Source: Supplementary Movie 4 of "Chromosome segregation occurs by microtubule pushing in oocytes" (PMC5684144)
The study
The authors ask which parts of the acentrosomal meiotic spindle, and which proteins, are needed to separate chromosomes in female meiosis. They use live imaging, electron tomography, laser ablation and genetic perturbation.

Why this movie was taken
It follows the microtubule motor dynein during meiosis I in fertilized oocytes with or without two proteins, ASPM-1 (Asp, a spindle pole protein) and LIN-5 (NuMA, a microtubule-associated protein). Top: control. Bottom: aspm-1 and lin-5 depleted together by RNAi. Cyan is DHC-1::GFP (dynein heavy chain); magenta is mCherry::H2B (histone, marking chromosomes). Each frame is a maximum projection of 4 spinning-disk confocal planes 2 µm apart, taken every 20 s. The printed clock runs from -160 to 440 s, with 0 set at anaphase onset. Scale bar 5 µm.

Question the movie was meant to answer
Where is dynein over time relative to the chromosomes in control and depleted oocytes, and what do the chromosomes do in each?

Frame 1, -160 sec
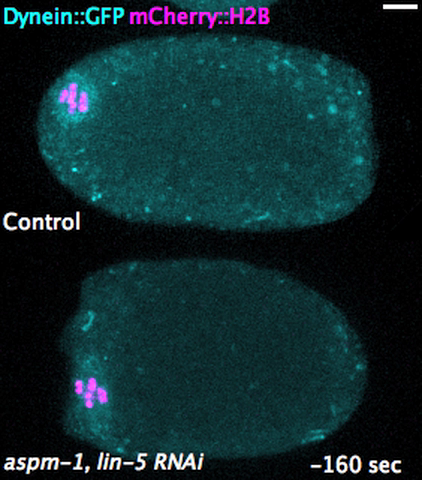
Each fertilized oocyte is in meiosis I, preparing to keep one set of homologous chromosomes and discard the other in a polar body. Its spindle has no centrosomes, so motors and crosslinkers must organize the microtubules around the six bivalents, the paired homologs. From other work, ASPM-1 positions LIN-5, and LIN-5 brings dynein, a minus-end-directed motor, to the spindle poles; dynein is only slightly enriched there on the metaphase spindle, rises strongly as anaphase begins, and is needed for focused poles, normal spindle length and rotation [PMC8963883]. Cohesin between homologs is then cleaved and anaphase begins. Removing both proteins tests whether this polar dynein is needed to separate chromosomes, or only to shape and orient the spindle.

Both oocytes are still before anaphase, with H2B marking one compact group of chromosomes close to the cortex at one end of the cell. In the control, rod-shaped bivalents lie roughly parallel, as expected on a bipolar spindle, and dynein forms a diffuse halo around them, probably on or near the spindle, without sharp polar foci. The depleted oocyte also gathers its bivalents, though more irregularly, within a broader dynein haze. That haze looks fainter, but the whole cell is dimmer: dynein around the chromosomes is about twice the cytoplasmic level in both oocytes, so some motor probably binds the spindle without ASPM-1 and LIN-5. Dynein also sits in puncta and short streaks near the cortex of both cells. At this stage, loss of polar recruitment cannot yet be judged.

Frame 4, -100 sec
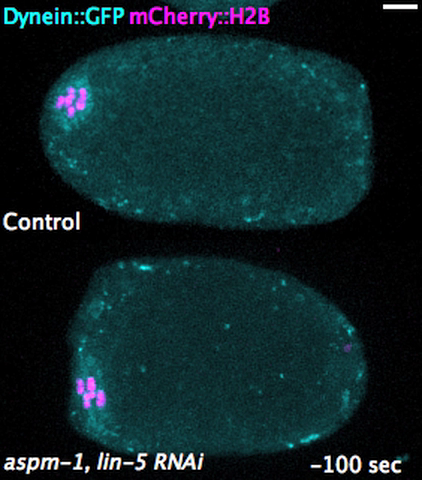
Both oocytes hold their spindles in metaphase, with homologs still joined. In the control, the bivalents shift relative to one another but stay in one tight group beside the cortex, as expected if spindle forces are balanced while cohesin remains intact. Dynein keeps surrounding them as a diffuse halo. A patch beside the chromosomes brightens briefly but does not last, so stable polar accumulation has not begun.

In the depleted oocyte the bivalents also stay together, now as short, roughly parallel rods, suggesting that the spindle can hold and partly align them with little ASPM-1 or LIN-5. Dynein haze extends along the cortex on either side of them, perhaps on a longer or less focused microtubule array. Cortical dynein puncta and streaks change continually in both cells, consistent with motor movement or turnover, so the depletion has not abolished dynein's cortical association. A faint H2B spot appearing at the opposite end is probably sperm chromatin entering the imaged planes.

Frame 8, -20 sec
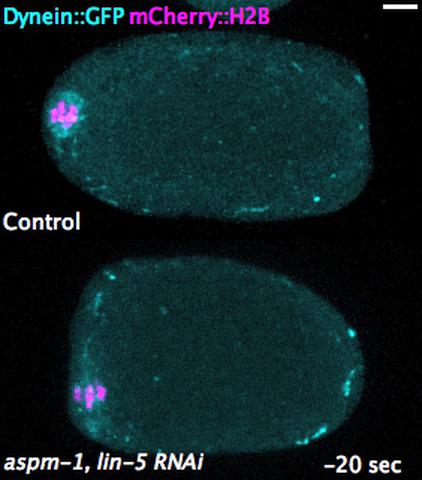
Shortly before anaphase, the control spindle appears to be shortening. Its dynein halo contracts into a smaller, brighter, rounded zone, denser on both sides of the chromosomes along the cortex, while the bivalents crowd together. The group also slides about 2 µm along the cortex toward the tip of the cell and moves slightly closer to the surface, though slight rolling of the cell could contribute. Dynein is probably beginning to concentrate toward the poles, where it could draw microtubule minus ends inward. The microtubules are unlabelled, so spindle length is inferred, and rotation is not yet clear.

The depleted oocyte shows neither compaction nor this movement. Its bivalents settle into a more orderly row running inward from the cortex, still unseparated, while dynein stays spread along the cortex on both sides at about twice the cytoplasmic level, much as before. This fits a spindle lying parallel to the cortex that aligns chromosomes and still binds dynein but fails to concentrate it. Bright cortical dynein streaks persist, so the defect looks specific to the spindle. In both cells some cortical dynein now forms longer streaks. These are probably linear elements, assemblies of outer kinetochore proteins beneath the oocyte cortex on which dynein has been reported [PMC13245919], rather than motor simply tracking cortical microtubules.

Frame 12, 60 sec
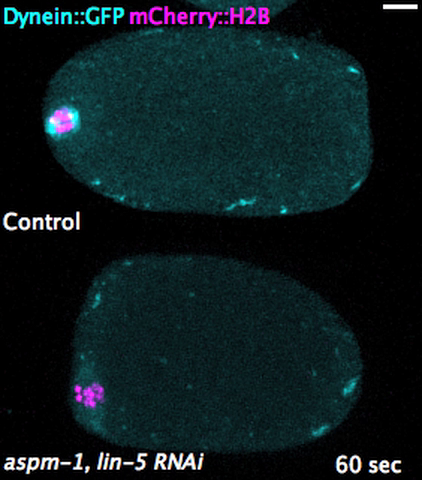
Both oocytes enter anaphase, but only the control concentrates dynein at its spindle poles. Control dynein condenses from a loose halo into two bright caps, the sharpest gain coming by 60 s. The caps nearly touch the chromosomes, as expected if dynein-driven shortening has drawn the poles in against them. The spindle also rotates: its dynein-rich ends lay mostly along the cortex, and now one cap abuts the surface while the other faces the cytoplasm at an oblique angle. The packed H2B rods run roughly from cap to cap, and the narrow dark gap between them runs the same way, so it divides neighbouring bivalents rather than homologs. No parting of homologs can be seen yet in the control.

In the depleted oocyte, the three-rod row holds through 20 s, begins to show waists at 40 s, and breaks into smaller, paired H2B bodies by 60 s. Homologs are probably coming apart after cohesin loss, without dynein caps, compaction or evident rotation. Separation into two sets is not yet clear. The cell as a whole dims, but dynein around the chromosomes stays near 1.9 times the cytoplasmic level, so the spindle has neither gained polar dynein nor clearly lost what it had.

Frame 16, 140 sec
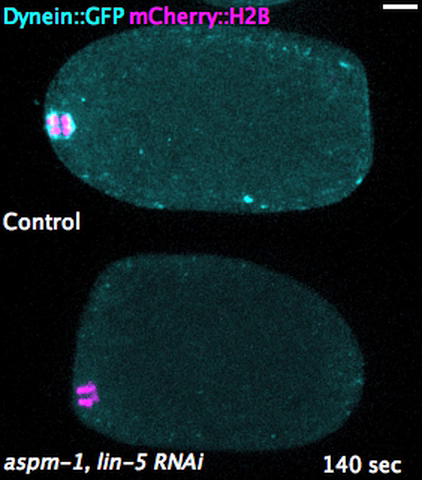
Both oocytes have now sorted their homologs into two sets, so chromosomes can separate without visible dynein caps. In the control, the spindle finishes turning by 80 to 100 s: H2B resolves into two plates parallel to the cortex, clearly parted by 120 s, one against the surface for discard and the other facing the cytoplasm. Dynein covers their outer faces and flanks but is sparser in the gap. With the poles already against the chromosomes, further parting probably relies on microtubules between them, which are unlabelled here; other work attributes this stage to pushing by the array that elongates between homologs [PMC10775986].

In the depleted oocyte, the H2B bodies form two rows by 80 to 100 s, then consolidate into bars separated by a similar distance, a little under 2 µm centre to centre. They part along the cortex, so the spindle has not rotated and neither set is positioned outermost. The dynein haze around them fades steadily, from nearly twice the cytoplasmic level to about 1.5 times, so dynein declines at the spindle as the homologs part. Long cortical dynein streaks also dwindle in both cells, almost completely in the depleted one, as expected if linear elements disassemble in anaphase I [PMC13245919].

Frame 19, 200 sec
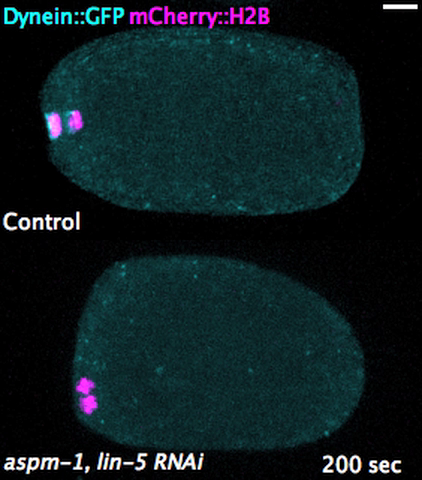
Both oocytes now drive their homolog sets farther apart, and the depleted one does so while the last of its spindle dynein fades toward background. Control centre-to-centre spacing grows from just under 2 to about 3 µm, mostly after 180 s, and the depleted oocyte's grows from about 1.7 to 2.7 µm. Motor force from dynein caps therefore seems dispensable for most of this movement; microtubules pushing between the sets are a likely source. They are unlabelled here, but a companion tubulin movie shows a dense bundle between the separating sets in both control and doubly depleted oocytes.

In the control, the outer plate stays at the cortex while the inner plate moves into the cytoplasm. Dynein still borders the outer plate, but has largely left the inner plate's cytoplasmic face and now lies mainly on the side toward the gap. The inner polar cap is probably disassembling, leaving dynein on remaining spindle microtubules. The cell surface bends beside the outer plate, perhaps an early sign of polar body formation.

The depleted oocyte's bars round into lobed clusters, both still beside the cortex. Bright cortical dynein foci fade in the control, beyond the general dimming.

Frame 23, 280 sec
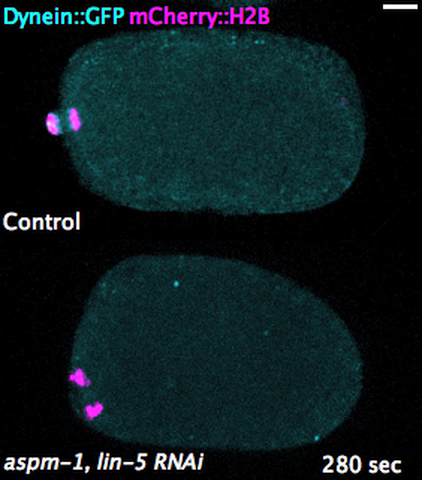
The two oocytes diverge here: the control begins to extrude a polar body while its homolog sets stay about 3 µm apart, whereas the depleted oocyte keeps separating its sets. In the control, the cell surface around the outer plate flattens by 220 to 240 s and then retreats, leaving that plate protruding by 260 s. From other work, actomyosin contraction drives this remodelling, so the plate is probably being excluded mainly by cortical movement rather than further spindle elongation. Dynein remains between the plates, perhaps on remaining spindle microtubules, while its outer-face cap weakens.

In the depleted oocyte, spacing rises steadily from nearly 3 to about 5 µm, with no lasting dynein enrichment at either set. This strengthens the case for dynein-independent separation, probably by central microtubules pushing outward. The axis tilts modestly as one cluster reaches the surface and the other moves slightly inward, but no protrusion forms, so successful segregation has not yet become extrusion.

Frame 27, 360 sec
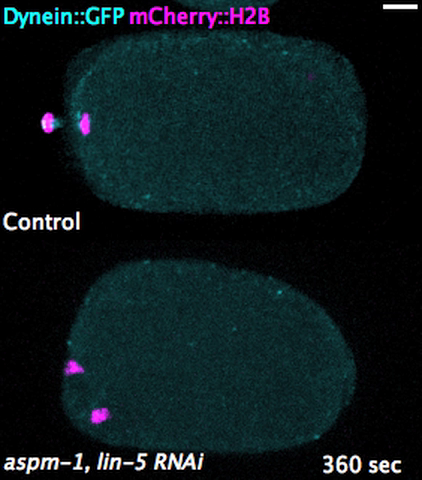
The control completes the visible expulsion of its outer homolog set, while the sets keep moving apart in both oocytes. Control spacing, nearly static before, now grows steadily from about 3.3 to 5.5 µm. The inner plate accounts for most of this by moving inward as the neighbouring surface recedes, so cortical remodelling probably contributes alongside spindle elongation. The outer plate ends clear of the oocyte surface, presumably in a polar body, though without a membrane marker its closure cannot be confirmed.

Control dynein between the plates splits by about 320 s: one part tapers from the outer plate toward the oocyte, and the other shrinks to a small patch beside the inner plate. This probably reflects the central spindle being pinched or disassembled as the polar body separates.

The depleted oocyte's clusters part from about 5 to 8 µm, exceeding the control, with dynein around them now almost at the cytoplasmic level. Polar dynein is therefore unlikely to power this late separation, which fits other work showing that the array between homologs pushes them apart [PMC10775986]. Both clusters remain inside the cell, so the failure remains one of orientation and extrusion.

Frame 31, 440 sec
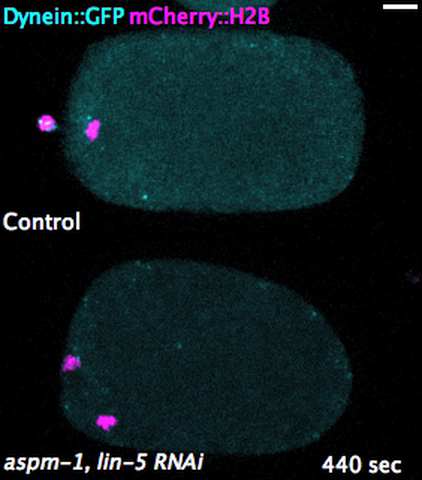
Both oocytes are late in meiosis I with their homolog sets still moving apart, but only the control has expelled one. Control spacing grows from about 5.5 to nearly 7 µm as the inner set moves deeper while the expelled set barely shifts. The expelled chromatin rounds up and its dynein tail toward the oocyte shrinks, leaving dynein spots overlapping the H2B, probably motor trapped in the polar body. Dynein beside the inner set is a short streak at 400 s and only a small dot by 440 s, as expected if remaining spindle microtubules are disassembling. The inner set also tilts and becomes lobed, so it is probably no longer held flat by the spindle.

In the depleted oocyte, separation pauses near 8 µm until 400 s, then reaches about 10 µm, without dynein caps. Central microtubule pushing may persist, but cytoplasmic flow could contribute this late. One cluster touches the surface without protruding and the other lies deeper. In this oocyte, loss of ASPM-1 and LIN-5 therefore spares segregation but goes with no polar dynein accumulation, no early rotation and no extrusion. The last two may vary: in a companion movie, another doubly depleted oocyte swung its already separated sets perpendicular to the surface and one briefly protruded.

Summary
In *C. elegans* meiosis I, an acentrosomal spindle parts homologs and places one set against the cortex for disposal. From other work, ASPM-1 and LIN-5 bring dynein to the poles, where it focuses them and rotates the spindle [PMC8963883]. From -160 to -20 s, both oocytes hold their bivalents together near the cortex; the control's dynein halo then compacts, while the depleted oocyte keeps a spread haze, dimmer but about twofold over its own cytoplasm. By 60 s, control dynein forms two caps and the spindle is turning. By 140 s, both oocytes have two chromosome sets a little under 2 µm apart, stacked perpendicular to the cortex in the control but parted along it in the depleted oocyte. By 280 s, the control's outer set protrudes, and by 360 s it lies outside the oocyte. Spacing reaches nearly 7 µm in the control and 10 µm in the depleted oocyte by 440 s, where both sets remain inside. Central microtubules probably push them apart.

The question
Control dynein surrounds the bivalents (-160 to -20 s), caps the poles (60 s), covers the plates' outer faces and flanks (140 s), then lies mainly between the sets (200 to 280 s) and fades, except at the expelled chromatin (440 s). In the depleted oocyte dynein never forms caps: its haze holds near twofold over cytoplasm through 60 s, falls to about 1.5-fold by 140 s and is close to background by 300 s. Homologs separate in both, but only the control rotates early and extrudes a set. The movie answers location and chromosome behaviour clearly for these two cells. It only partly addresses whether dynein is needed: the motor is still present, some stays on the depleted spindle while homologs begin to part, and microtubules are unlabelled. Companion movies help: tubulin bundles fill the gap between sets in depleted oocytes, and sets still separate when a temperature-sensitive dynein is also inactivated. They also show one depleted oocyte turning its sets during anaphase, so the orientation defect may vary.

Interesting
First, cortical dynein streaks build to a peak around 20 to 60 s in the depleted oocyte and 60 to 100 s in the control, then dwindle, by 140 s and 200 s respectively. They probably mark linear elements, kinetochore-protein assemblies that disassemble in anaphase I while cortical microtubules persist [PMC13245919]. The loss is clear and not simply bleaching, since cytoplasmic signal recovers as streaks vanish; their identity is a guess. Image dynein with a linear-element protein, and arrest oocytes before anaphase.

Second, control dynein leaves the inner plate's cytoplasmic face (180 to 200 s) before the outer plate's cortical face. The cortex might stabilize the outer cap, or the poles might disassemble unequally. Confidence is moderate, with one cell and overlapping planes. Track ASPM-1 and microtubules in many oocytes, including unrotated spindles.

Third, the depleted oocyte's sets separate farther than the control's (5 versus 3 µm at 280 s). Polar dynein or polar body formation might limit elongation, or cytoplasmic flow might carry the sets apart. The difference is clear here, its generality unknown. Block extrusion with dynein caps intact, track yolk granules, and ablate central microtubules.

